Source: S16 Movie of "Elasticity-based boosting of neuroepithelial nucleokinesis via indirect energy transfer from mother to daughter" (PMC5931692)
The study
Neural progenitor cells span the wall of the developing cerebral cortex. Their nuclei and cell bodies (somata) move towards the apical surface in G2, cells divide there, and daughter nuclei move basally in G1. The authors use live imaging of cultured mouse cerebral walls, drugs, mechanical tests and simulations to ask what forces act in these movements.

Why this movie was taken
It is a drug test of the role of actomyosin in M-phase cells. Cerebral wall slices from E13 H2B-mCherry transgenic mice, in which the fluorescent histone marks nuclei and chromosomes (shown in grey), were embedded in collagen gel and treated with blebbistatin (20 µM), a myosin II inhibitor. The view is cross-sectional. Three panels, labelled case 1 to 3, each follow one cell soma marked by a magenta asterisk; there is no untreated control panel. Frames are 5 min apart; the printed clock runs from 0 to 190 min. No scale bar is shown, and no label marks the apical side.

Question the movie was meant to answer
When myosin II is inhibited, what happens to the position of M-phase cell somata, and to their division?

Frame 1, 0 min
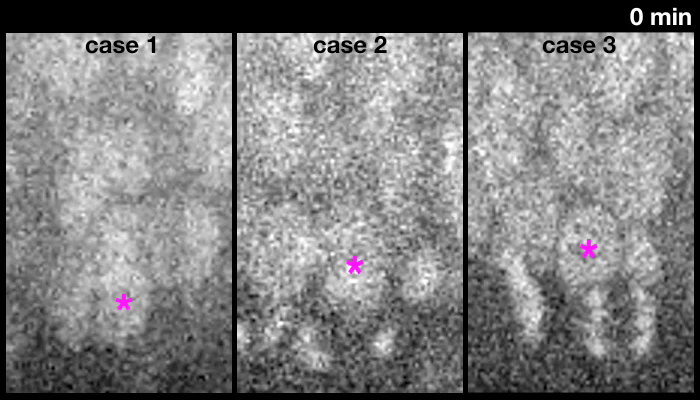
These are neural progenitors of the E13 cerebral wall, elongated cells that span from the ventricle to the pial side and pack their nuclei at different depths. Normally a nucleus moves apically in G2, the cell rounds up and divides at the ventricular surface, and the daughter nuclei return basally in G1. Myosin II pulling on cortical actin supports mitotic rounding, as known from other cells, and powers the cytokinetic ring. Blebbistatin blocks that contractility but should spare the microtubule spindle, so the test is whether M-phase somata still hold their apical place and split in two.

H2B-mCherry reports chromatin only, so soma outlines must be inferred. Nuclei crowd one side and stop at a dark, nucleus-poor margin, probably the ventricular side. The followed nuclei in cases 2 and 3 are rounded with diffuse chromatin, consistent with G2 or very early mitosis; case 1 is too faint to stage. Between the followed nuclei and the margin, case 3 has compact chromatin bars standing roughly perpendicular to it, probably metaphase plates or separating chromatids, and case 2 has small condensed clumps. Neighbours therefore seem to be in mitosis closest to the surface, with the followed nuclei in cases 2 and 3 sitting just basal to them. One frame cannot show movement or a drug effect.

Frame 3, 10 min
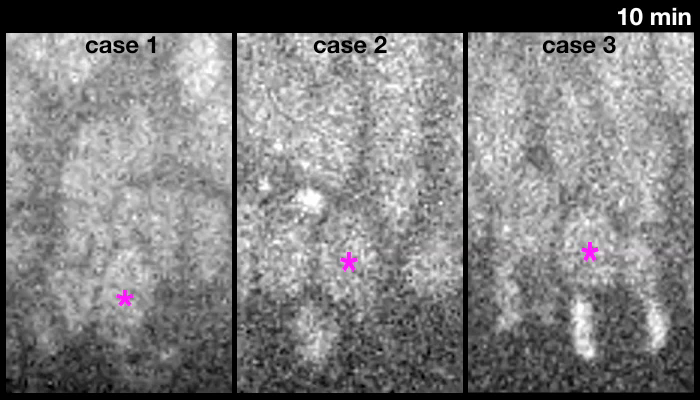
The three followed progenitors have not entered visible mitotic condensation: their H2B-mCherry stays diffuse, and their nuclei hold roughly the same depth. The small shifts are within frame-to-frame jitter, so this interval cannot yet test how M-phase somata behave without myosin II activity.

Neighbouring cells at the probable ventricular side are more informative. In case 3, the two chromatin bars apical to the followed nucleus move progressively apart along the surface while staying roughly parallel. They are probably sister chromatid sets in anaphase, with the spindle lying along the surface. That would fit microtubule-driven segregation continuing under blebbistatin, but two separate metaphase plates drifting apart remain possible. Membranes are unlabelled, so cytokinesis cannot be judged.

In case 2, condensed chromatin near the margin becomes a broader, more diffuse patch, perhaps a decondensing nucleus or a change of focus. A very compact bright body appears beside the followed nucleus, then shrinks; it could be pyknotic chromatin from a dying cell.

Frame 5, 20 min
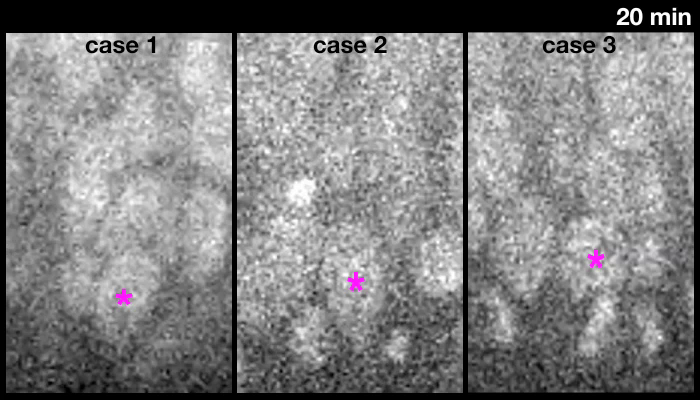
The followed progenitor in case 2 is probably making its last approach to the ventricular side. Over 10 min its nucleus shifts apically by about a third of its diameter, while the nucleus beside it stays at the same depth, so slice drift is a poor explanation. If this is G2 movement, either some apical travel persists in blebbistatin or the drug has not yet taken full effect, since the movie does not show when it was added. In rat cortex dynein carries G2 nuclei apically along microtubules [PMC4999518], whereas in zebrafish retina myosin II inhibition abolished rapid apical migration [PMC2791877]. The nuclei in cases 1 and 3 barely move. H2B-mCherry stays diffuse in all three, so none is visibly in mitosis and the test has yet to begin.

In case 3, the chromatin bars apical to the followed nucleus become dimmer and more ragged, as expected if separated sister sets are decondensing in telophase. They also tilt and come closer together instead of parting further. Failed cytokinesis could allow this, but so could changes in focus, and their pairing remains uncertain.

Correction: case 2's bright body persists, peaking at 15 min, so its earlier shrinkage was probably a focus effect.

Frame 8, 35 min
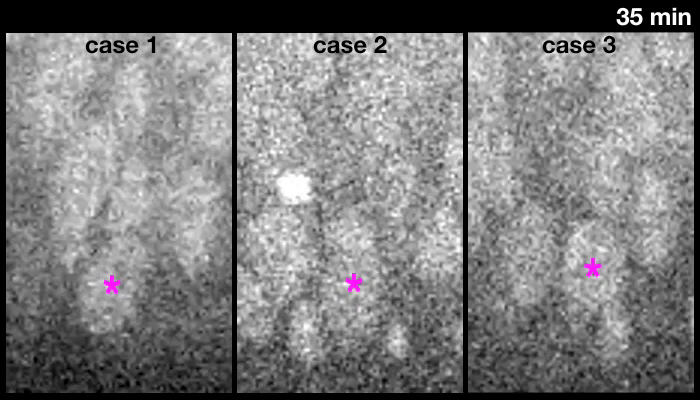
The followed progenitors remain in interphase or G2: H2B-mCherry stays diffuse in all three and no metaphase plate has formed, so the M-phase test still has not begun. In case 2 the apical approach has stalled, with the nucleus holding its depth as an oval stretched along the apicobasal axis, its apical end near two condensed clumps closer to the surface. The clumps might obstruct it, or it may simply have paused. Case 1's nucleus now stands out as a distinct oval, the most apical in its group, without a clear net advance. Case 3's nucleus shifts only slightly apically.

In case 3, two of three compact chromatin bodies near the surface fade between 25 and 30 min, leaving one just apical to the followed nucleus. Decondensation after mitosis could explain this, but their near-simultaneous loss also suits a focus change. With three bodies present at 20 min, my earlier pairing of two as sister sets is less secure. Case 2's clumps persist, so either slow mitotic exit or dying chromatin is possible.

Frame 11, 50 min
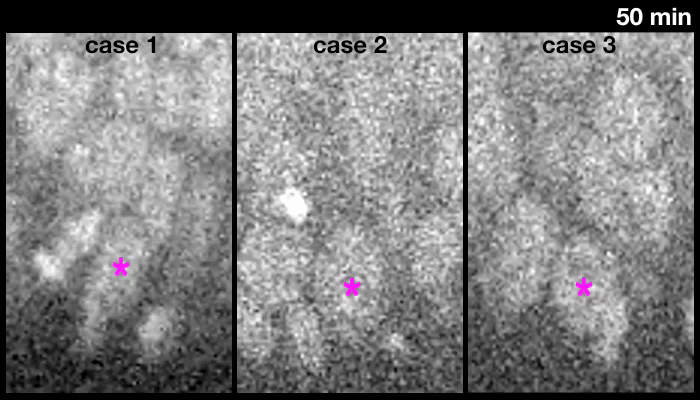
The followed progenitor in case 3 is now probably making its own G2 approach to the ventricular side. Its nucleus advances apically, mainly between 40 and 50 min, while the nucleus beside it stays near the same depth, and it ends up against the compact chromatin body nearer the surface. As in case 2 earlier, some apical travel therefore seems to persist in blebbistatin.

In case 1, the followed nucleus changes from an oval to a longer profile with a narrow apical end, while its marked centre shifts slightly basally. It may be squeezed between neighbours, or an overlapping nucleus may form the tail. Two condensed chromatin masses appear beside it, set back from the margin, and a third nearer the surface. The first two could be a neighbour in mitosis away from the surface, but other nuclei change too, suggesting a focus shift.

Case 2's nucleus remains stalled as one nearby clump dims. No followed cell shows a metaphase plate.

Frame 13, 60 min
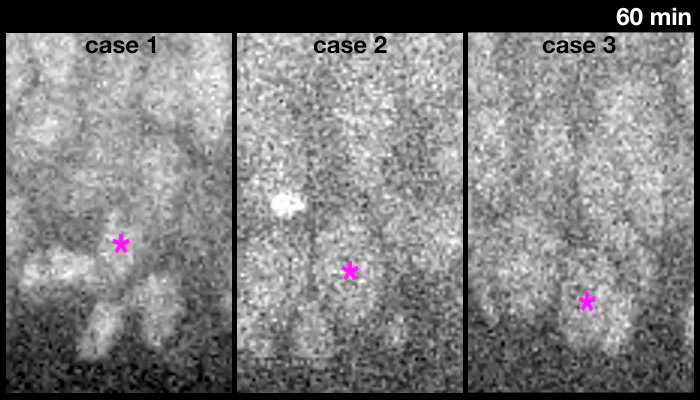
The followed progenitors in cases 1 and 2 are losing apical ground before any visible mitosis. Both nuclei shift basally in two successive steps, by roughly a quarter of a nuclear length, while case 2's very bright body stays at the same depth, so simple slice drift is unlikely there. Without myosin II activity, somata may be poorly anchored and displaced by crowded neighbours, but that is a guess. In case 1, two other nuclei now sit between the followed nucleus and the margin. One of them occupies the place of the earlier narrow tail, which was therefore probably an overlapping nucleus rather than a squeezed part of the followed one.

Case 3's nucleus goes the other way: it advances apically by 55 min, then holds beside the compact body, which becomes less distinct.

Case 1's two condensed masses, set back from the surface, come together into a ragged band lying nearly along the surface. A neighbour's chromosomes gathering into a plate seen edge-on would fit best, but a small round body at 55 min leaves dying chromatin possible. H2B-mCherry shows no metaphase plate in any followed cell.

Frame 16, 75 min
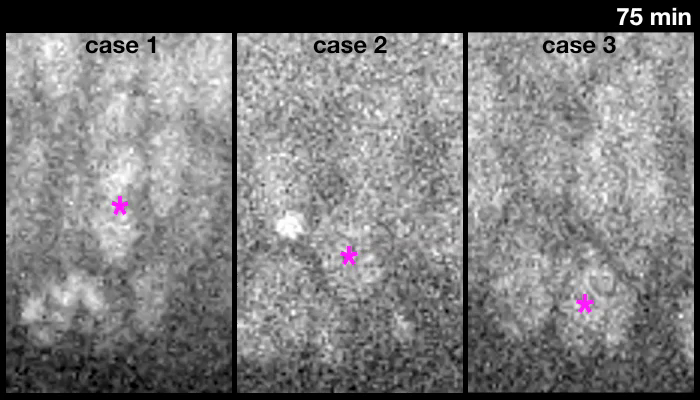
The followed progenitors in cases 1 and 2 keep moving away from the ventricular side, still with no metaphase plate. Case 1's nucleus retreats at every step, fastest between 70 and 75 min, and ends roughly half a nuclear length or more further basal. The condensed masses beside it shift apically, as does case 2's bright body while its followed nucleus retreats slightly. Uniform slice drift cannot produce these opposite movements. Weak apical holding without myosin II activity, combined with crowding, could let somata slip past one another, but that is a guess; ordinary G1 return is not excluded in case 1. Its longer profile at 75 min may include an overlapping nucleus.

Case 3's soma holds its apical place and its nucleus now looks broad and round, perhaps late G2, though the neighbouring compact body is no longer separable from it.

Case 1's neighbouring condensed band breaks into two masses, then several ragged clumps, without a clean pair of daughter nuclei. A plate that tilts, or chromosomes not yet stably aligned, would fit; so would a lobed nucleus after abnormal mitotic exit, or dying chromatin.

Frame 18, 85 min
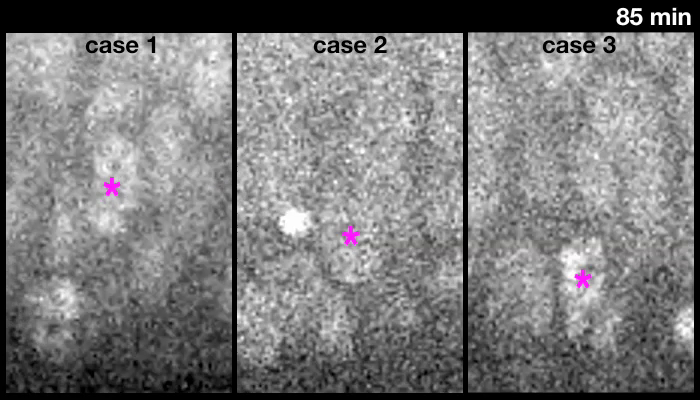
The followed progenitor in case 3 now begins to lose apical ground, and its chromatin may be condensing. Its marked centre shifts basally by about two-fifths of a nuclear diameter over two steps while the nucleus beside it holds its depth. By 85 min its broad, diffuse H2B-mCherry has become narrower, brighter and ragged, as expected in prophase or prometaphase. If so, this M-phase soma is slipping from the surface without myosin II activity; a focus change or an overlapping nucleus could also explain the new profile, and there is no clear metaphase plate.

Case 1's soma keeps retreating, moving as far between 75 and 80 min as in the step before, then pausing. Compact chromatin appears just basal to its marked centre at 80 min, then gives way to an oval, with a smaller clump on the apical side, so its stage is unclear. In case 2 the marked centre moves basally, but the nuclear signal shifts less, so the retreat is modest.

Case 1's ragged neighbouring clumps resolve into two rounder, ring-like profiles near the surface. Either nuclei are reforming after mitosis, or a prometaphase ring of chromosomes is being seen obliquely; both fit better than dying chromatin.

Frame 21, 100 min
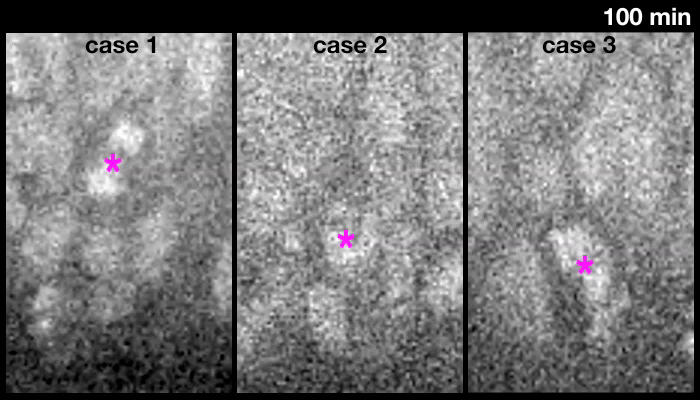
The followed progenitor in case 1 is now in mitosis well away from the ventricular surface, most likely in prometaphase. Condensed H2B-mCherry resolves into two masses on either side of the marked centre by 90 min, one of them bar-like, and both are compact by 100 min. Their spacing stays near one nuclear width over these 10 min, whereas sister sets in anaphase should move apart; a ring of chromosomes cut across its middle fits better, although early anaphase cannot be excluded. In an untreated progenitor filmed in the same study, such a ring appears just before anaphase. The pair lies roughly along the apicobasal axis, retreats further basally, and leaves several dimmer nuclei apical to it. Condensed chromatin at this depth also makes the ordinary G1 return I left open at 75 min unlikely.

Case 3's soma slips basally by 90 min, then holds. Its chromatin goes from a compact clump to a slanted band, perhaps mitotic, but a nucleus just apical probably merges with it. Case 2's soma barely moves, and its chromatin looks somewhat more compact by 100 min, so it may be approaching mitosis. The very bright body beside it disappears between 95 and 100 min, through clearance or by leaving focus.

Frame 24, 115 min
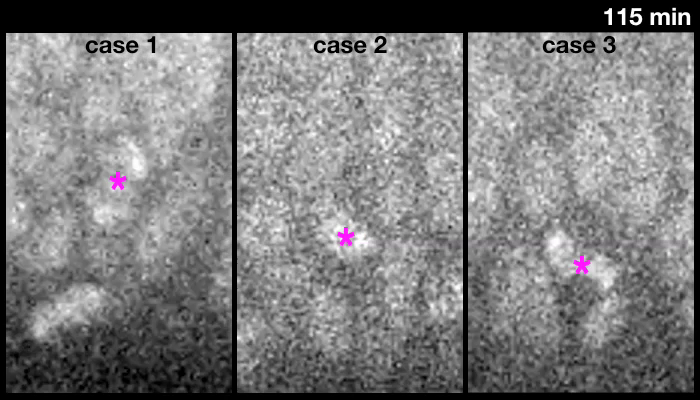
The followed progenitors hold condensed chromatin away from the ventricular surface without yet segregating it. In case 1, the two H2B-mCherry masses open at 105 min into a ragged ring around the marked centre, about as wide as their earlier spacing, then appear as two masses again by 110 min and look dimmer by 115 min. One prometaphase ring seen from changing angles would explain all these views. In an untreated progenitor filmed in the same study, the chromatin also turned from an edge-on bar to a ring within 5 min, so such turning is not in itself a drug effect. The basal retreat stops, and the soma drifts slightly apically with several nuclei still between it and the margin.

Case 3's band resolves into two compact masses flanking the centre, with a third nucleus apical to them, supporting the overlap suspected earlier. Their axis changes between frames, so a turning or tilting ring or plate may be involved here too. Case 2's chromatin becomes more compact at a steady depth, probably entering mitosis.

In case 1, a neighbour's long, sharp chromatin bar appears at the margin and tilts by 115 min. It is most like a metaphase plate seen edge-on and lying along the surface, which would point its spindle along the apicobasal axis; joined reforming nuclei are less likely.

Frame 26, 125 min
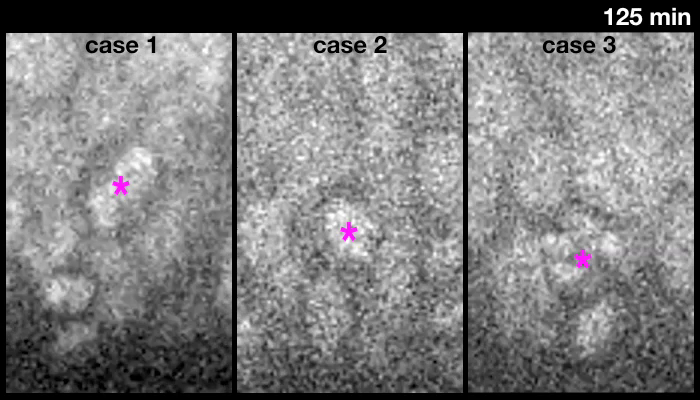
A neighbour of the followed cell in case 1 now enters anaphase at the ventricular surface. Its chromatin bar thickens at 120 min and by 125 min has split into two sets stacked along the apicobasal axis, about one nuclear width apart. The bar was therefore a metaphase plate, and its microtubule spindle can still segregate chromosomes without myosin II activity, though along an axis perpendicular to the surface. Cytokinesis is not reported by H2B-mCherry.

The followed progenitor in case 1 does not separate its chromatin. Its two masses persist at 120 min and form a slanted, nearly continuous band through the marked centre by 125 min, as expected for a plate or ring of chromosomes seen edge-on; daughter nuclei pressed together remain possible. The soma holds its depth after a slight apical drift, so its displacement is not reversed.

In case 3, the two masses hold until 120 min, then give way to several small clumps around the centre. Unstable chromosome alignment or lobed, reforming nuclei could produce this. The soma edges basally, while the separate apical nucleus becomes a clearer oval. Case 2's compact chromatin broadens into an oblique oval with little change in depth, still not a definite plate.

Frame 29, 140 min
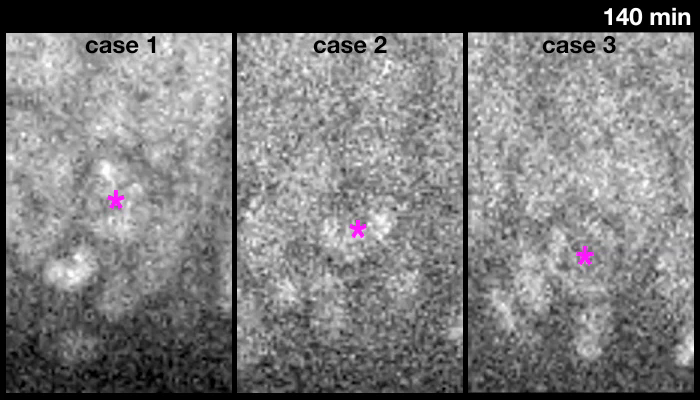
The followed progenitor in case 2 is now clearly in mitosis without returning to the ventricular side, but has not yet segregated its chromatin. Its oblique H2B-mCherry oval swings to the opposite tilt and narrows to a bar by 130 min, then by 140 min shows as two masses flanking the marked centre, roughly parallel to the surface. A turning metaphase plate or prometaphase ring, seen first edge-on and then more obliquely, fits this best; anaphase along the surface is possible, although the masses do not take the form of facing bars. The soma's depth is nearly constant.

In case 1, the slanted band becomes a bar beside a dim mass, then several small, uneven lobes around the centre, while the soma drifts apically. This suits chromosomes still unaligned or a ring turning in the slice; a multilobed nucleus after failed mitotic exit is also possible. The neighbour that entered anaphase at the margin continues it: the gap between its sister sets widens by about 30% between 125 and 135 min, the basal set moving away from the surface.

Case 3's clumps form a loose ring at 135 min, then fade by 140 min at an almost unchanged depth, through turning, decondensation or loss of focus. Its apical neighbour persists. Without a membrane label, furrowing cannot be judged in any case.

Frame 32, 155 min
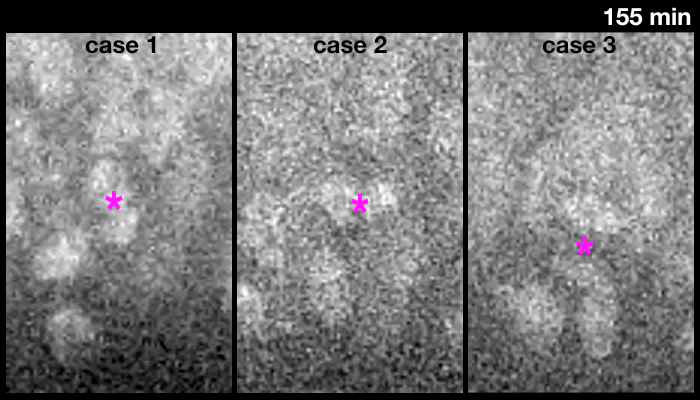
The followed progenitor in case 3 probably enters anaphase away from the ventricular surface. From 145 min two narrow, similarly tilted H2B-mCherry bars lie basal and apical to its marked centre, a little over one nuclear width apart, with a chromatin-poor gap between them and another nucleus still apical. Their parallel outlines fit sister sets on a roughly apicobasal spindle, but interphase nuclei overlap the basal one. The soma edges basally.

Case 2's soma loses depth quickly while its chromatin axis stays unsettled. After holding until 145 min, it moves basally by a little under half a nuclear diameter over two steps, while an apical neighbour keeps its depth, so slice drift is unlikely. Its two masses lie apicobasally at 145 min, then along the surface, joining into one long band by 155 min, as expected of a turning metaphase plate. In case 1, the lobes resolve into two ovals flanking the marked centre at steady depth, so a tilted plate or ring, or paired daughter nuclei, in one cell or two, remain possible.

Case 3's neighbour near the surface shows two parallel chromatin bars at 145 min, which round up, then become one broad patch by 155 min. Sister sets coming back together after failed cytokinesis would fit, though a focus change could also merge them.

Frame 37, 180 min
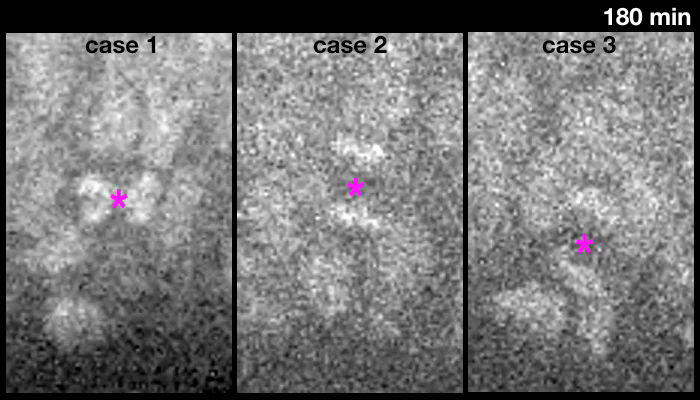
The followed progenitors now segregate their chromatin well away from the ventricular surface, with other nuclei still lying apical to them. Case 2 is clearest: its H2B-mCherry forms a surface-parallel band at 160 min, opens into two dim sets by 165 min, and by 170 min shows two parallel bars further apart on either side of the marked centre. A metaphase plate has entered anaphase, with the spindle along the apicobasal axis. The soma also shifts basally again at the start of anaphase. In case 1, two masses merge into one broad body at 170 min, become lobed, then part along the surface as two bar-like sets by 180 min, probably the start of its anaphase.

Case 3's probable sister sets, basal and apical to its centre, sharpen by 160 min, supporting the earlier segregation. Microtubule spindles thus seem to work without myosin II activity, but somata fail to regain the surface. Cytokinesis remains unseen. Case 3 from 160 min and case 2 from 170 min repeat one image, so their stillness is not arrest.

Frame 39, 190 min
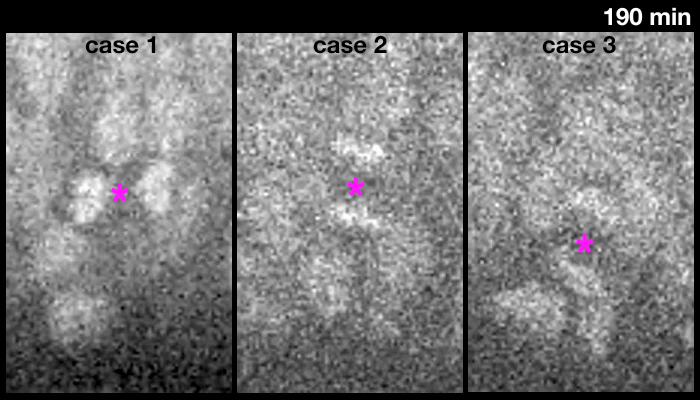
The followed progenitor in case 1 completes a clear anaphase well away from the ventricular surface, with other nuclei still apical to it. Its two H2B-mCherry sets brighten into facing bars by 185 min, then move apart along the surface between 185 and 190 min, widening their spacing by roughly 40% and leaving a chromatin-free gap at the marked centre. That supports the late anaphase proposed at 180 min and suggests that the microtubule spindle can still segregate chromosomes without myosin II activity. Condensed chromatin was visible from 80–90 min, about 90 min before the sets parted, so mitosis was probably prolonged; an untreated progenitor filmed in the same study took about 45 min from visible rounding to anaphase.

The soma stays near its displaced depth, shifting at most slightly basally. Together with the earlier retreats in cases 2 and 3, whose images remain frozen, this suggests that actomyosin helps keep M-phase somata apical. Whether weaker cortical rounding or apical anchorage lets neighbours displace them is a guess. Cytokinesis remains untested: the wider gap could lie between two cells or within one undivided cell.

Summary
Neural progenitors normally bring their nuclei to the ventricular surface in G2, round up and divide there. Here myosin II was inhibited and H2B-mCherry reported chromatin only. The followed nuclei first lay near the probable ventricular side with diffuse chromatin. Those in cases 2 (by 20 min) and 3 (mainly 40–55 min) still advanced apically, so some apical travel persisted, unless the drug had not yet taken full effect. The somata then lost ground: case 1 slightly before 50 min and clearly after it, fastest at 70–80 min; case 2 in steps from about 55 min and again after 145 min; case 3 from about 80 min. Chromatin condensed at roughly 80–110 min and then stayed a long time as rings, bands and paired masses, most likely unsettled prometaphase or turning metaphase plates. Sister sets separated away from the surface, from about 145 min in case 3 (probable), 165–170 min in case 2 and 180–190 min in case 1, with other nuclei lying apical to them. A neighbour in case 1 held a plate at the margin at 110 min and segregated it apicobasally by 125 min. Microtubule spindles probably did this work, while actomyosin seems to help hold the somata apically.

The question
With myosin II inhibited, M-phase somata slip basally and segregate their chromosomes away from the surface. The movie answers this partly. Displacement is clear in case 1 (0, 50 and 85 min; about two nuclear widths) and case 2 (50, 85 and 190 min; nearly two). Case 3 is weaker: from its most apical position at 65 min it retreats about one nuclear width, to about its starting depth. Untreated progenitors in other movies of the study stay at the surface through anaphase, which supports a drug effect. Chromosome segregation is clear in cases 1 and 2 at 190 min and probable in case 3. Cytokinesis cannot be judged without a membrane label or later frames, although blebbistatin blocks it in zebrafish retina [PMC2791877]. With no untreated panel and three selected cells, the movie cannot show how common the effect is, or whether lost rounding, lost anchorage or crowding causes it.

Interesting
1. Basal slippage began before visible condensation in cases 1 and 2. Actomyosin may already hold somata apically in late G2. Moderate confidence, because early prophase is hard to see here. Test: image a cell-cycle reporter with membrane and apical-junction labels, with and without blebbistatin.

2. Mitosis looked slow: about 90 min from visible condensation to anaphase in case 1 and roughly 60 min in cases 2 and 3, against about 45 min from rounding to anaphase in one untreated progenitor of the study. Plates and rings turned repeatedly, but an untreated plate also turned within 5 min, so duration is the stronger sign. In brain organoids, activating Hedgehog signalling increases spindle rotation and prolongs mitosis, probably through weaker spindle anchoring [PMC12179144]; poor rounding might act similarly. Phototoxicity could contribute. Moderate to low confidence. Test: time mitosis in treated and control slices with spindle and kinetochore labels, and with drug washout.

3. Sister sets separated along the surface in case 1 but along the apicobasal axis in case 2, and probably in case 3. Case 1's neighbour also segregated apicobasally although it was still at the surface, so displacement alone need not explain the axis. In other pseudostratified epithelia, loss of mitotic rounding lets spindles turn apicobasally [PMC7132200]. The axes are fairly clear, the cause is a guess. Test: measure spindle angles in 3D against depth and cell shape, with apical attachment labelled.

